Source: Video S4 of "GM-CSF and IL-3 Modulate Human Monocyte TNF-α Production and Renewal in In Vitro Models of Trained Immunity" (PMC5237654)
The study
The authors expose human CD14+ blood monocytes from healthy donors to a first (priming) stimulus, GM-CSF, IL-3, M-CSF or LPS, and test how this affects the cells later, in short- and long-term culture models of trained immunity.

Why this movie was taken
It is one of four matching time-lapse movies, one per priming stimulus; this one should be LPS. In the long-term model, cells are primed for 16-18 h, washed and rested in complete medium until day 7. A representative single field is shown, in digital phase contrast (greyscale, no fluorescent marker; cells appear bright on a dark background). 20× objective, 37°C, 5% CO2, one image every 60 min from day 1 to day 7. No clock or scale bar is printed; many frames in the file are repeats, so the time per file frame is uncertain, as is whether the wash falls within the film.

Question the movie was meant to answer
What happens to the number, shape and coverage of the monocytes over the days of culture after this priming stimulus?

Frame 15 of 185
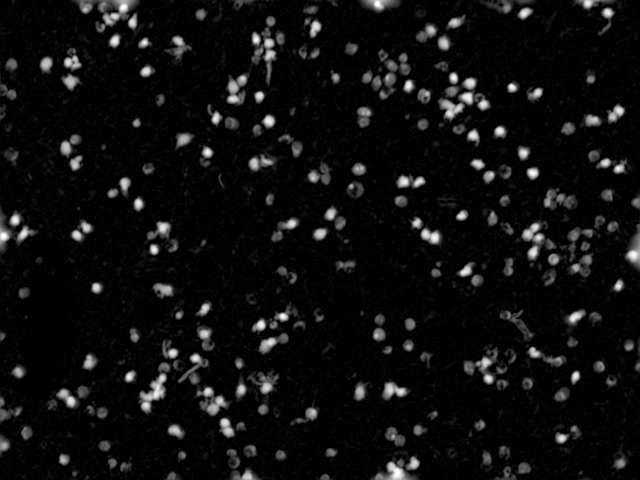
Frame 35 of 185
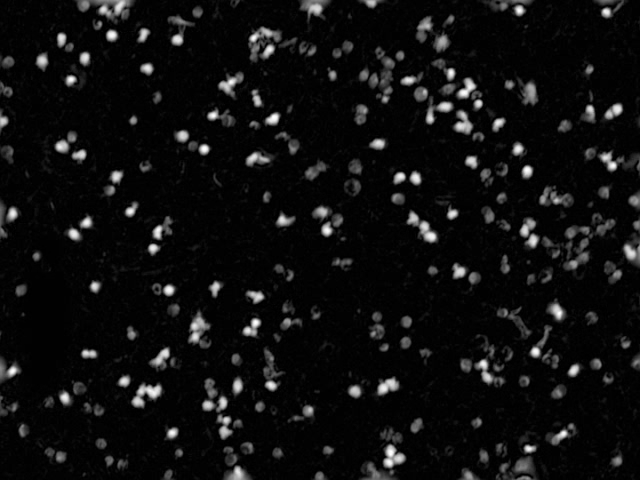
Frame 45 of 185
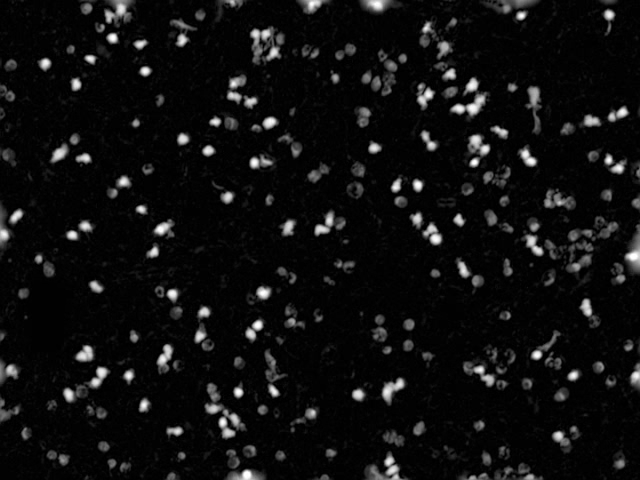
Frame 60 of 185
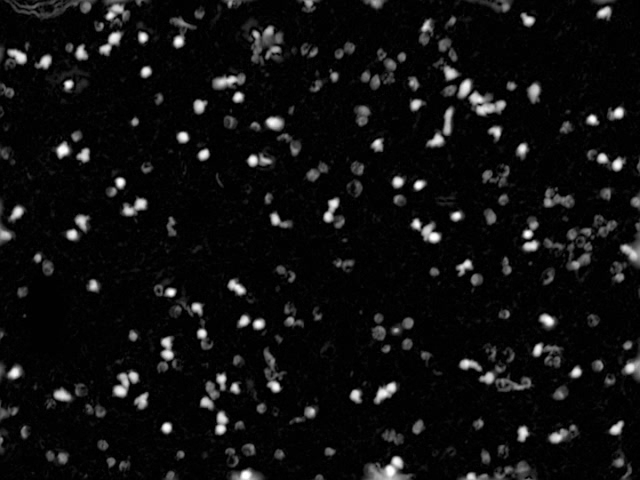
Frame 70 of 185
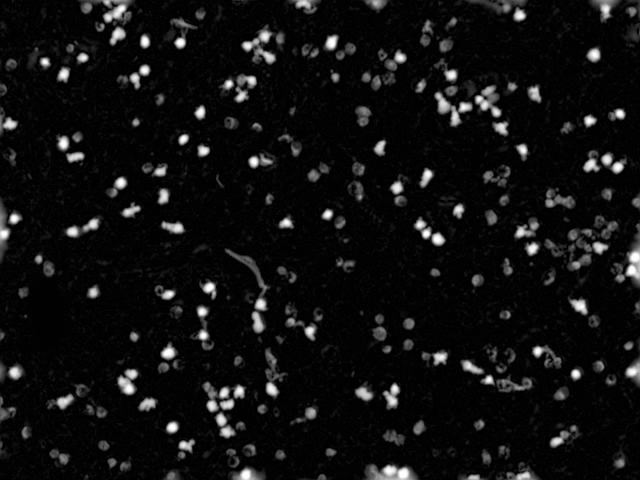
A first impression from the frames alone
A live cell stays beside one ring-like body over many images, then sits on it, and the ring is gone as the cell on the site looks larger. Frames: from frame 11 to 78 the hollow ring nearly always has a bright cell against its side. At frame 81 a broad, angular bright cell lies on the ring's exact site, no ring is seen again, and at 88-98 the cell there is large and uneven. Contacts are generally described as brief, so this prolonged attendance followed by loss is unusual and is among the best candidates for completed uptake. Inference: slow recognition or engulfment of an aged corpse. Different cells may have taken turns at the site, and dislodgement would also remove the ring.

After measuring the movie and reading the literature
A ring-shaped remnant vanishes under a covering cell
A small hollow body, probably a dead-cell remnant, lay beside a monocyte for 16 distinct images and then disappeared while a bright cell sat on it; that cell was more likely a larger newcomer than the long-standing neighbour, and the film cannot tell swallowing from carrying away.

In a film that should show LPS-primed human monocytes, one small hollow body lies left of centre with a bright, shape-changing cell beside it. The first reader proposed that this cell slowly recognised an aged corpse, engulfed it and enlarged.

What would prove this cannot be run here: there are only 37 distinct images, no corpse label, and bright cells clip. The test that could be run went against it. Of 13 ring-like bodies with a bright neighbour for at least ten consecutive images, 11 were not lost.

The observation itself is partly right. The ring stays put for k0-k15 (frames 1-80), with a bright cell within 11 px in 16 of 16 images. A bright cell covers it, and by k18 the exposed part of the site is empty (mean 5.7 against 39.8); it stays empty after the cells leave.

The same-cell claim is the weak part. A second cell, already larger, approaches over k10-k15 and touches the attendant (38k against 22k). At k16-17 the site cell measures 43k then 38k, with another cell of 32k then 19k to the right. The newcomer probably took the site, although the 32k value is high for the attendant. The large mass at k19 splits into two cell-sized parts. The ring's 5k is below the noise on such cells, so enlargement by eating is not shown.

Loss does seem tied to covering. In this movie bodies fell to background in 5 of 1,986 uncovered intervals, against 4 of 8 cover episodes, counting the target as corrected by eye. In the other three movies 9 of 13 automated cover episodes ended in loss, only some checked by eye. But covering is not sufficient: half survived here, and one ring in Video S3 plainly reappears.

Covering could mean uptake or dragging. At k21 a body closely matching the ring in area and brightness sits against a cell 34 px away and is gone with it by k23. It may be the ring, or a bleb.

Long neighbouring is ordinary: 38 of 148 bright cells hold station for 15 or more images.

The paper uses these films only for cell number; Figures 5-7 and S2 show nothing on corpses. The nearest opened work shows human monocytes taking up late apoptotic cells; reduced efferocytosis under LPS is also known.

Verdict: one real loss under cover. Slow attendance ending in uptake by the same cell is about 12% likely; the mode of removal is untested.

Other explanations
1. Slow recognition then uptake by the attendant (the reader's reading): about 12%. For: contact 16/16, then loss. Against: a larger newcomer fits the site cell better; an attendant-sized 19k cell is elsewhere at k17; 11 of 13 long-neighboured rings are not lost.
2. Uptake by the newcomer: about 40%. For: loss during cover; 43k at k16 is near 38k + 5k. Against: within noise, and 38k again at k17.
3. Pulled loose and carried: about 42%. For: a body of area 71 and sum 4.7k (ring 80, 5.0k) appears against a cell at (135,263) at k21, about 34 px away; an attached body is still there at k22, and cell and body are gone at k23. At k19 a 2.2k bud lies by the site mass. Body (502,198) is lost after cover and a similar one lies about 10 px away at k28. Against: not followed between k15 and k21; no ring match above 0.7 nearby after k15; the k21 body could be a bleb of the cell with the diffuse halo at k20.
4. Chance detachment while covered: about 5%. It exists (122,465 vanishes with no cell seen) but is rare, 5 of 1,986 uncovered intervals.
5. Drift, focus or compression artefact: about 1%; a dim body at (173,309) stays detectable through the loss.

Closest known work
Nearest: PMC4047901 (opened by keyword). Primary human CD14+ monocytes take up late apoptotic/secondary necrotic Jurkat cells in 2 h cocultures, more when serum-treated and C1q-positive. Same: human monocytes and late corpses. Differs: flow cytometry of labelled targets, no long contact, no individual histories.
PMC6001567 (opened): LPS lowers MerTK and efferocytosis in human monocyte-derived macrophages (about 40% take up apoptotic cells). Differs: differentiated cells, 24 h LPS.
PMC5319838 (opened): live imaging of primary human macrophages internalising dead infected macrophages. Differs: tuberculosis infection.
PMC6396166 (opened): live imaging of BMDMs engulfing apoptotic and necrotic thymocytes. Differs: mouse.
PMC7612538 (opened): fly macrophages clear necrotic corpses in 30-60 min; overburdened ones fail despite contact with the wound. Differs: species and setting.
PMC3123306 (opened by keyword): nothing on contact in the passage returned.
Left as new: only the single history of a long-neighboured remnant lost when another cell covers it.

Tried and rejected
A check (ring detector) returned no output; replaced by a synthetic ring template, which also accepts discs and some faint or irregular patches, so its counts are approximate. The blob detector missed the target. Integrated intensity as an uptake test was rejected (noise, clipping).
Automated fates were wrong in known cases: a check scored the target as surviving (cell edge in the window at k18), and a check scored S3 (121,339) as lost after cover although by eye it survives that cover. 'Gone' calls in a check (main: 9 of 84; 45 still occupied, 30 to the end or never unobstructed) include doubtful bodies such as (45,269) and (424,354).
Differences in loss between priming conditions were not interpreted: few bodies, unequal density.

